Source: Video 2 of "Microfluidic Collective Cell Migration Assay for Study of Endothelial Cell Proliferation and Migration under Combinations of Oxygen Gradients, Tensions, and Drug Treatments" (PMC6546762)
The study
The authors build a PDMS microfluidic device in which human umbilical vein endothelial cells (HUVECs) grow on fibronectin in a 1 mm-wide culture channel. Trypsin flowed along both sides of a confluent layer leaves a central strip of cells about 300 µm wide. They then film the strip under different oxygen conditions (normoxia, oxygen gradient, 1% hypoxia) and, in other experiments, with drugs.

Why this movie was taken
It is the control, with normal growth medium, no drug and uniform normoxia (about 20% oxygen), in an incubator at 37 °C and 5% CO2. The medium is kept static. Single-panel brightfield phase view with no fluorescent marker. The movie covers a 16 h experiment; the methods give one image every 3 min for real-time recording. No clock or scale bar is visible in the frames supplied.

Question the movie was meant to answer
What do the cells and the two edges of the strip do over time under uniform normoxia, and how do the left and right sides compare?

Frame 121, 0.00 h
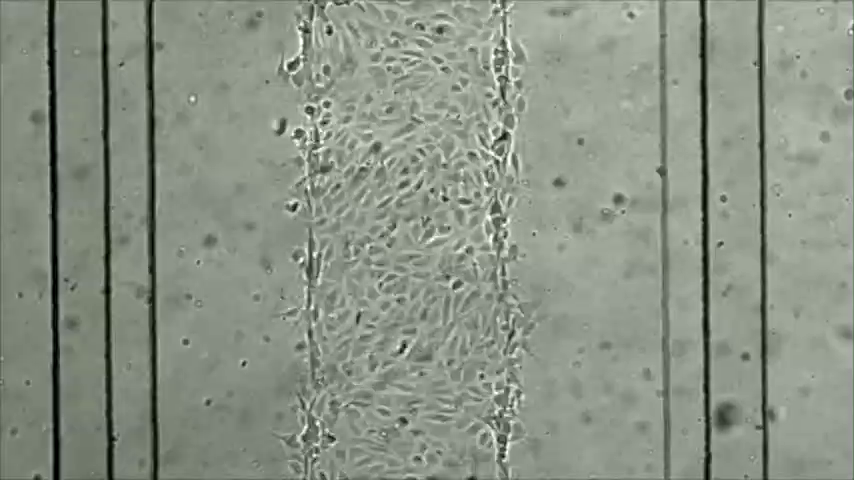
This is a sheet of human endothelial cells, the cells that line blood vessels, cut to leave two free edges facing open fibronectin. In endothelium generally, VE-cadherin junctions couple neighbours and confluence restrains movement and division, while integrins grip the matrix. Losing neighbours on one side usually lets border cells polarise, push out actin-driven lamellipodia and pull followers along through those junctions. With static medium, 20% oxygen on both sides and no drug, nothing imposed should favour one direction, so the control asks how far each edge advances by itself and whether the two match.

At the start, the strip is still packed with flattened, mostly elongated cells in locally aligned patches, with no obvious holes, so the interior seems to have survived the trypsin. The borders are rougher: many cells there are rounded and strongly refractile, probably because trypsin cut their adhesions and they have yet to respread. A few already reach outward with thin, pointed processes on both sides, though one frame cannot separate new protrusions from remnants of partial detachment. Slightly more cells lie outside the right border line. The flanking floor out to the channel walls is essentially free of spread cells, leaving room to migrate both ways.

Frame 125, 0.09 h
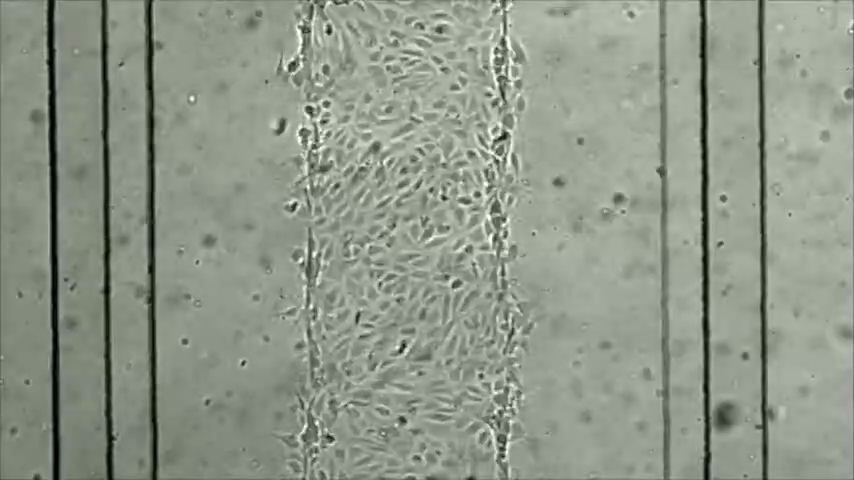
The endothelial strip has not measurably advanced in these five or so minutes. Both borders, the pointed processes reaching out from them and the packing of the interior stay essentially as they were. That fits the biology: HUVECs typically crawl at roughly 10–30 µm per hour, so a border cell would cover only one to three micrometres here, and building new integrin adhesions and pulling followers along takes longer still.

The rounded, refractile border cells remain rounded and in place. They have not visibly respread, which on fibronectin usually takes tens of minutes. They are probably still tethered to the floor or to neighbours, although in static medium even a loosely attached cell could stay put. The persistent outward processes still cannot be assigned to new protrusion or to trypsin remnants. Neither side leads yet, so the slight excess of cells outside the right border remains a starting difference rather than faster migration.

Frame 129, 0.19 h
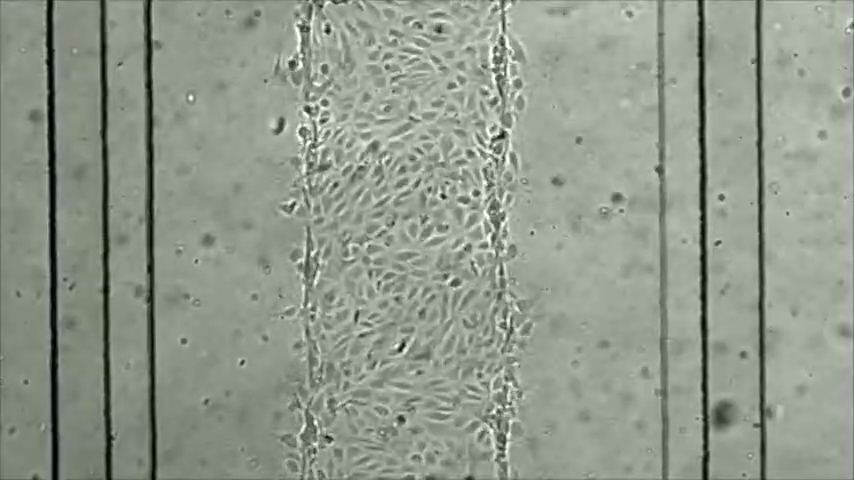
The endothelial sheet is still in the lag before migration as a front, but single border cells are beginning to respread. After about eleven minutes neither border has advanced measurably; the strip and both channel walls moved together by a small amount, which is a shift of the field and not edge movement.

On the left, a refractile cell just outside the mid-height border puts out a darker lobe on its outward side: its footprint grows by about a fifth in this interval, while the brightest-rimmed body beside it stays put. A rounded cell a little below it loses about a quarter of its contrast, as a cell does when it flattens. Focus sharpened slightly meanwhile, which would strengthen outlines rather than soften them, so respreading is the better reading. These cells are probably regaining integrin grip and starting the Rac-driven actin assembly that precedes lamellipodia, though brightfield shows only the shape.

Most other border cells stay refractile, and the lack of rapid recoil gives no sign that the edges are peeling back. The interior keeps its packing and alignment. Left and right are still evenly matched in advance.

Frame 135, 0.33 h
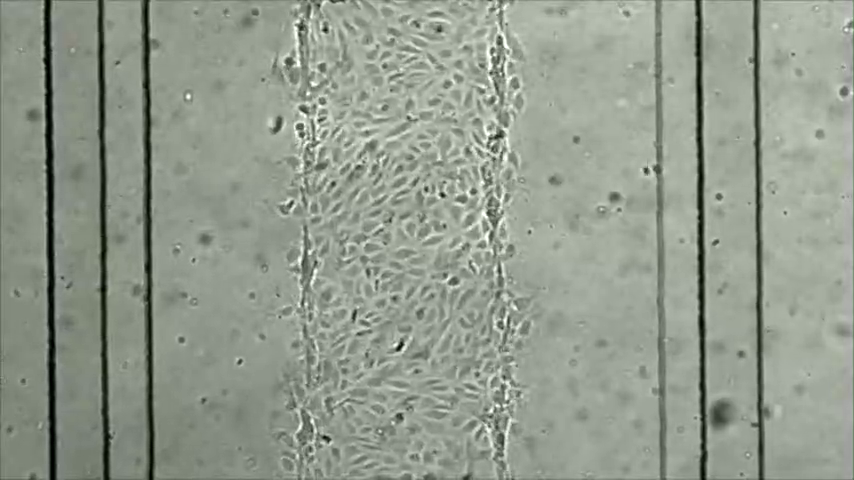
The endothelial strip is still in its lag at 20 minutes. Relative to the channel walls, which drift with the cells, neither border has advanced measurably. At the typical crawling speed given earlier, about eight minutes would add only 1–4 µm, close to what this magnification can resolve, so very slow creeping cannot be excluded.

Individual border cells can still be recognised in place, including the detached-looking cell beyond the left edge and the slender process near the top of that edge. Most border cells remain refractile, so broad respreading has not begun. That these outliers stay put suggests, without proving it, that they are still tethered to the fibronectin. The interior keeps its alignment and neighbours, so any signal from the free edges has not visibly mobilised cells behind them. Left and right still match in showing no clear advance.

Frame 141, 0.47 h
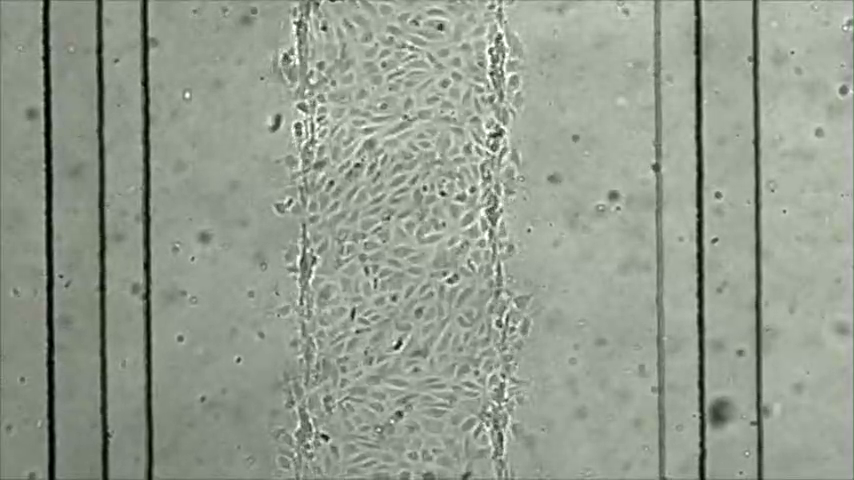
The endothelial strip is still mostly in its lag at about 28 minutes: measured against the channel walls, neither border has advanced as a front. Single cells, however, keep respreading. On the left, the lobed cell just outside the mid-height border now covers roughly two-thirds more floor than at the start, and its outer edge lies about 10 µm farther out. The small, bright-rimmed body beside it and the detached-looking body above it keep their distance from the wall, so field drift cannot explain the difference. On the right, below mid-height, a wedge-shaped cell and the compact cell beneath it now stand out as separate, broader outlines.

This fits trypsin-treated cells regaining integrin grip at different times, probably as Rac-driven actin begins to push against new adhesions. It is spreading rather than travel, because the sheet behind has not moved. Most border cells on both sides remain refractile, and the interior keeps its packing and alignment, so followers are not visibly recruited. A few spreading cells do not amount to a left–right difference in edge advance.

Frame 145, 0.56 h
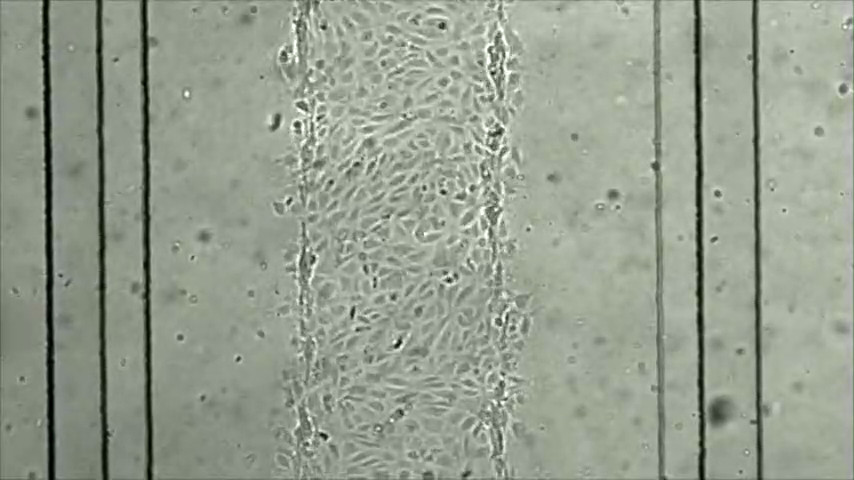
The endothelial strip remains in its lag at about 34 minutes. Neither border has advanced as a front relative to the channel walls, and interior cells keep their neighbours and alignment, so there is no sign yet of followers being pulled outward.

The one place worth following is still the lobed cell outside the left border at mid-height. It has kept its outward position, and its outer end now looks slightly blunter and broader, while the detached-looking cell above it has not moved. A shape that persists and widens fits a lamellipodium gaining hold on fibronectin better than a passing wobble, but the change is only about as large as the resolution limit, so this is a guess.

Most other border cells on both sides stay refractile, probably because their adhesions are still recovering from trypsin. Left and right remain matched in showing no measurable advance.

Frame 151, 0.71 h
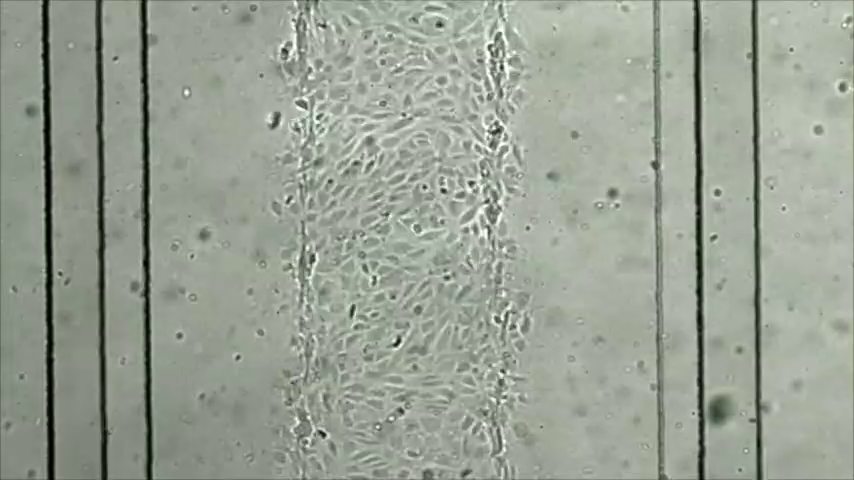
The endothelial strip still holds its width at about 43 minutes. Neither border has advanced relative to the channel walls, the floor beyond both edges remains free of spread cells away from the strip, and the interior keeps its alignment, so followers show no sign of being pulled outward.

Single cells are completing their respreading. The lobed left-side cell at mid-height has resolved into a smooth, flat oval lying clear of the small refractile body it first sat against. Its footprint is about twice that at the start and its outer edge about 15 µm farther out, so the protrusion has held. This supports a lamellipodium that built lasting integrin adhesions, although brightfield cannot show them. Higher up, a rounded border cell beside the detached-looking body, which had become two-lobed, abruptly loses its dark, refractile outline. Respreading is likely, but collapse of a dying cell would look similar.

On the right, separate flattened outlines are becoming clearer beyond the border line, though much of the line is still refractile. These are changes of cell shape, not travel, so the two edges still match in advance.

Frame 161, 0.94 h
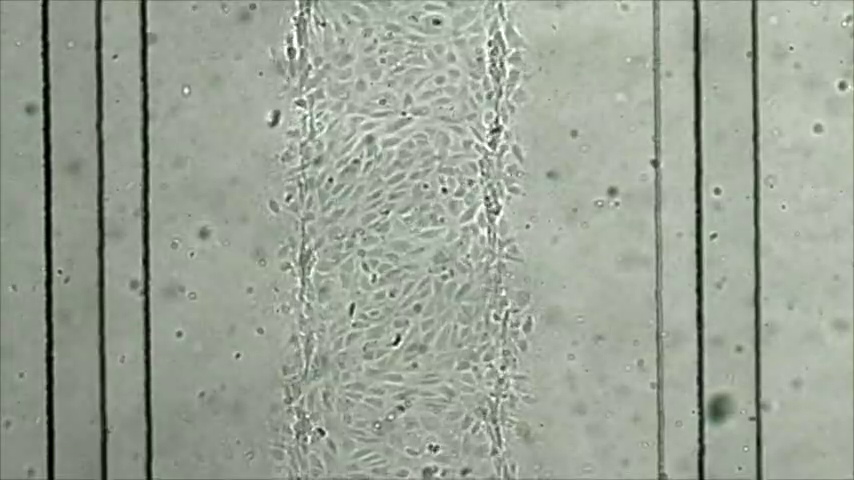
The endothelial border cells are now respreading on both sides. On the right, a cluster just outside the lower-middle border loses several of its dark bodies and bright rims, and a neighbour above it gains a thin outward process that persists. On the left, the dark cell beside the detached-looking cell fades into its surroundings, and flattened cells show more clearly outside the border line. This happens gradually and outlasts frame-to-frame flicker, supporting respreading over a focus change for last note's fading cell. Integrins are probably regaining grip on fibronectin, letting actin flatten the cells, a step that usually precedes crawling.

In the interior near the bottom, two small dark, bright-rimmed bodies appear at 0.75–0.80 h where none was visible before and draw together into one lobed clump. No single rounded cell came first, so early blebbing death or a dead fragment is likelier than mitotic rounding.

The outermost cells have moved outward little, if at all, and the interior keeps its alignment. The edges remain matched in advance.

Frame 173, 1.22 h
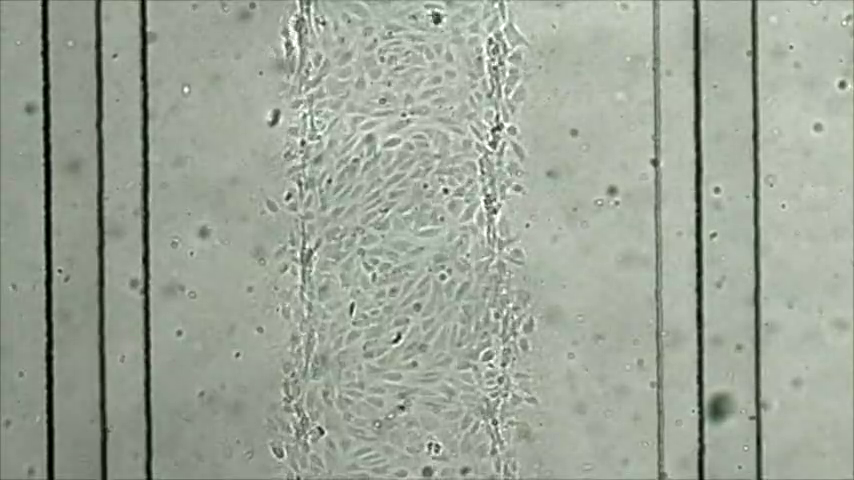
The endothelial border cells continue to respread, and some now look polarised outward, a step between regaining grip and crawling. The flat, oval left-side cell at mid-height keeps creeping: its outer edge gains another 5 µm or so and carries a faint ruffled fringe, while its body barely moves. On the right, several border cells become flatter, with distinct pointed outlines, especially near the top and just below mid-height. Rac-driven actin pushing against new integrin adhesions probably underlies both. Dark, refractile clumps persist along the border lines, so recovery remains uneven.

The clump low in the interior remains a few dark, bright-rimmed lobes, without two matched daughters, which keeps death likelier than division. By contrast, a cell just inside the lower right border has become round and bright-rimmed around a still-whole body, a possible mitotic rounding.

The detached-looking cell stays put and the interior keeps its alignment. Any outward gain is only a few micrometres, giving neither edge a clear lead.

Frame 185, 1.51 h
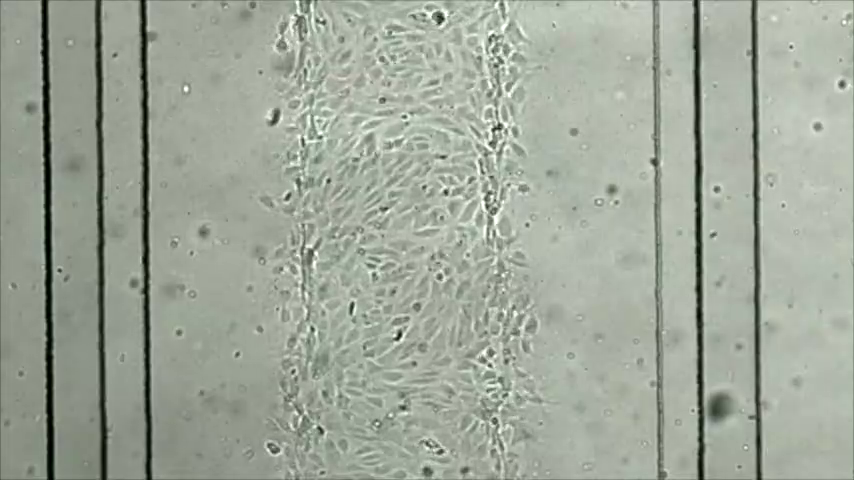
The endothelial sheet is dividing as well as repairing its edges. In the upper interior, an elongated cell in the aligned patch condenses within about three minutes into two dark bodies with a bright gap between them. The pair persists side by side for several frames, then fades and flattens. This is probably anaphase and cytokinesis followed by respreading daughters, faster and more orderly than death would look. Only slight rounding beforehand fits a cell still held by neighbours. A second division follows just inside the lower right border, where the round, bright-rimmed cell splits at about 1.36 h into two facing bodies of equal size beside an older dark fragment. Neither need be a response to the cut, since mitosis takes hours of preparation.

The clump low in the interior instead stretches into an uneven chain of small bodies and does not flatten, which fits blebbing death.

Border cells keep flattening on both sides; the left mid-height cell now draws out a tapered outer end, and a low right-side cell has a longer, thinner outward process. The fronts have gained only a few micrometres at most, with no clear leader.

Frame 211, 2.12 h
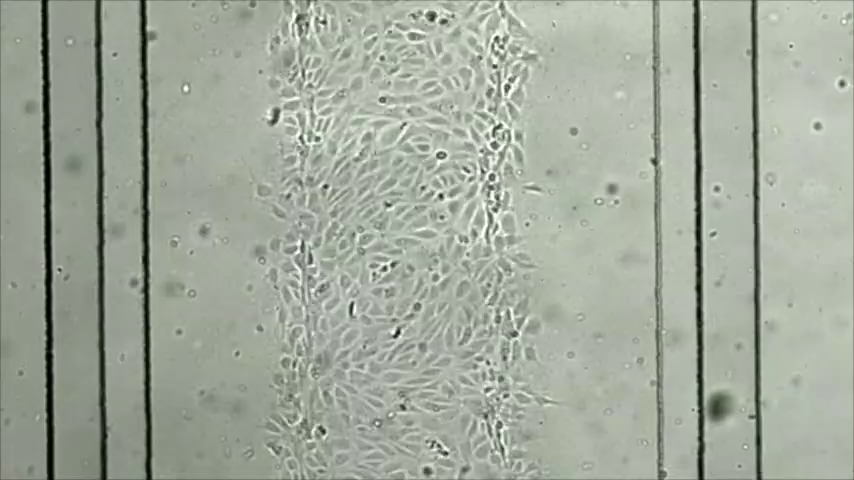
The endothelial edges are passing from respreading into early crawling. Outside the upper right border, a compact dark cell stretches into a spindle between about 1.6 and 1.9 h, then stands slightly apart, its long axis outward and its body nearly 20 µm farther out. Displacement with polarisation suggests actin-driven protrusion now pulls against integrin adhesions, while its neighbour contacts have probably weakened. The low right-side process persists.

On the left, rounded cells at the top and bottom of the border flatten, the mid-height pioneer sends out a long, thin process, and spread cells close in on the still stationary detached-looking cell. The final frame's sharper contrast exaggerates their outlines. Averaged along each edge, both fronts creep outward by a little under 10 µm; the right has the clearest single pioneer, not a faster front.

In the upper interior near the right border, an elongated dark cell rounds up and stays dark and bright-centred from about 1.7 h onward, probably mitotic but undivided. The clump low in the interior remains a chain of small bodies, as expected of a dead cell.

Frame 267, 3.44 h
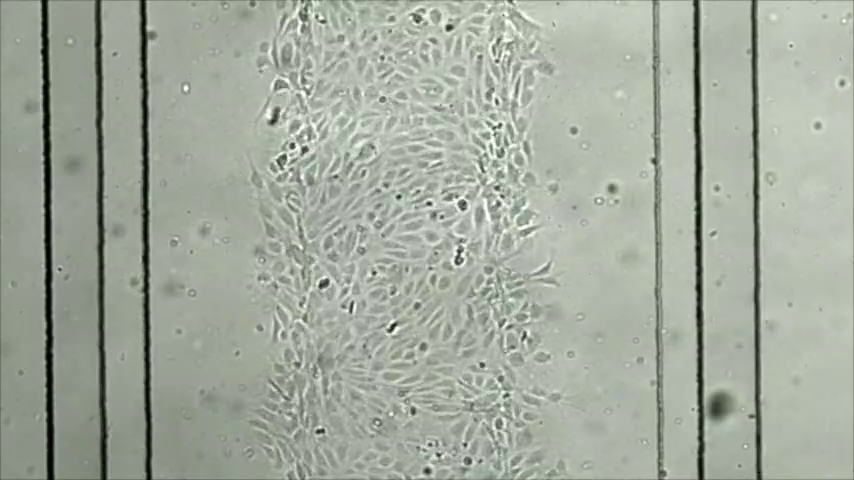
The endothelial fronts now advance as groups. Border cells on both sides have lost much of their refractile outline and stretch outward as pointed, spread cells, consistent with stronger integrin grip and coordinated crawling. On the right, the upper spindle keeps leading: its body gains some 40 µm, then becomes compact as its thin tail to the sheet fades, so it has probably released its rear contacts. Below it several cells fan out just below mid-height; the low process reaches farthest near 2.7–2.9 h, then thins. On the left, the mid-height pioneer and cells near the bottom project outward. Averaged along the edge, the right gains about 30 µm, pioneers included, and the left about 15 µm, but both unevenly.

The interior keeps turning over. Just below mid-height toward the left, one cell forms paired dark bodies at 2.78 h; a second shows a dark band across a cleared oval, like a metaphase plate, then splits at 2.96 h. Both are best read as divisions. The rounded cell in the upper interior flattens by 2.56 h, but I cannot resolve daughters. By contrast, dark clumps near both borders persist for about an hour and one becomes a chain of bodies, more like blebbing death, perhaps delayed trypsin damage.

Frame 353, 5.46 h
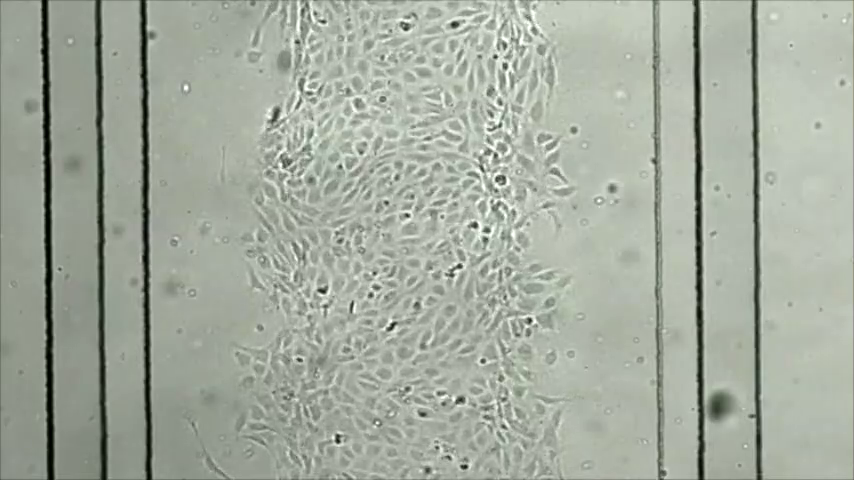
The endothelial edges keep advancing, but as uneven groups, and the first pioneers give way. The upper right pioneer stalls and neighbours catch up with it by about 4.3 h; by 5.46 h several spread, pointed cells stand beyond that border, and the group below mid-height has broadened. On the left, the mid-height pioneer loses its long process at about 4.2 h and falls back toward the sheet, leaving a thin, isolated sliver outside, perhaps a torn-off process. The low right process, now part of a spindle-shaped cell, lengthens to about 5.1 h, then shortens, so reaching far is not yet gripping. The lower left fans outward, while the upper left near the stationary dark clump barely gains. A very long cell enters from beyond the lower edge of the view. Average gains are similar, about 15–20 µm on each side.

The interior stays closed and divides. Near the right border two cells, one round and one spindle-shaped, split at about 4.0 h, and a large rounded cell in the upper left interior splits into two facing daughters at 4.5 h, which then flatten. In the lower interior, elongated cells become more cobblestone-like, perhaps as followers rearrange; the upper curved alignment weakens but persists. The dark chain near the right persists, supporting death.

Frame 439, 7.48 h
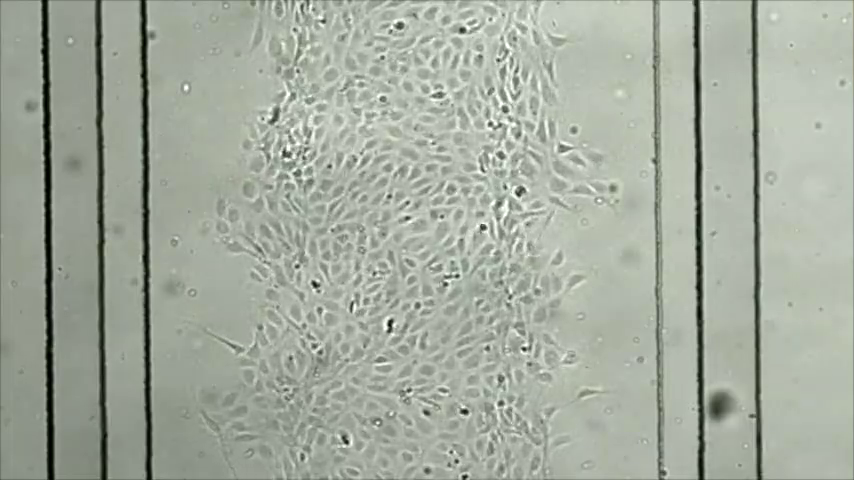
The endothelial fronts have sped up into loose, outward-pointing groups. Taking the inner walls as bounding the 1 mm channel, the right upper-middle pioneers gain roughly 60–80 µm and the left mid-height bulge about 50–60 µm. The upper left still lags beside its dark clump. The low right-side process now has a cell body well beyond the sheet, so its earlier shortening was not a failed attempt. On the left, the front catches up with the isolated long cell, while another spindle reaches outward above it.

Followers seem to be joining in. A dark, rounded body riding on the right border band shifts about 40 µm outward, while the dark chain deeper inside stays put. This fits cells near the edge being drawn out through VE-cadherin junctions while the core stays still, though followers may also crawl actively.

At 7.15 h a spread right-border cell forms two dark, facing bodies, which flatten by 7.48 h, probably a division in the thinning margin. Both sides advance patchily; the right leads only locally.

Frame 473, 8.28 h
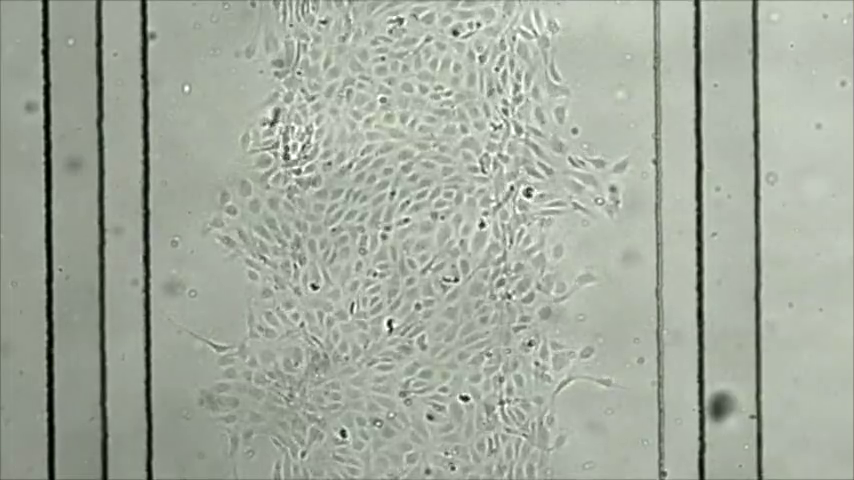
The endothelial fronts are now dividing while they migrate, on both sides. In the right upper-middle group, a compact border cell is already cleft by 7.62 h and forms two facing bodies by 7.76 h; these flatten and elongate by 8.28 h, best explained as mitosis with respreading daughters. At the lower left margin, a refractile spindle splits end to end at about 7.95 h, and its daughters spread and separate. Around the right-hand division neighbours keep moving: the outermost pioneer gains roughly 50 µm, so one cell's division does not stall the group.

Lower on the right, two leaders draw away on long, thin tails that still reach the sheet, and a follower's body now lies along the lowest tail. Their fronts are probably advancing faster than actomyosin can release the rear adhesions, though the tails may also keep junctional contact. On the left, the mid-height bulge and the lower spindle gain about 15–30 µm, and the long lower-left cell is no longer distinct from the front; the upper left still lags.

The dark body on the right border moves outward another 15 µm or so while the deeper chain stays put, again suggesting margin flow around a quiet core. The right gains more here, chiefly through a few leaders.

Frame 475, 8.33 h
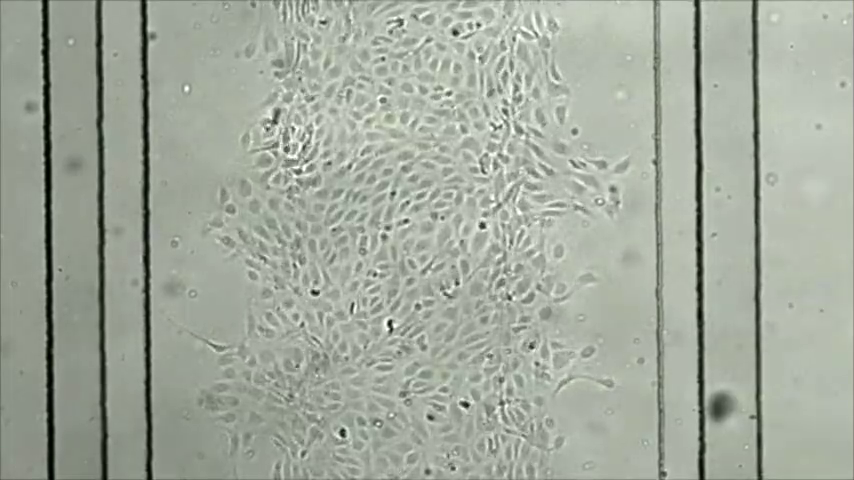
The endothelial sheet itself hardly changes in these three minutes, as crawling at the rates seen so far would predict, but some dark bodies lying on it lose their hold. The rounded one that had ridden outward on the right border band is gone, and the cells beneath show no gap. Abrupt loss without spreading or paired daughters fits a dead or dying cell lifting off, probably after its integrin and junctional contacts failed. My earlier use of this body as a marker of margin flow is therefore weaker, since a loosely held passenger could also slide.

Deeper inside, the dark chain tilts and breaks up into an irregular curve, more like fragmentation or loosening than division. A dark body low in the interior shifts about 10 µm, too fast for normal crawling, while others stay fixed. A small disturbance of the medium could have moved the weakest-held bodies.

The low right leader's forward tip looks shorter, perhaps a brief retraction. Neither front measurably advances.

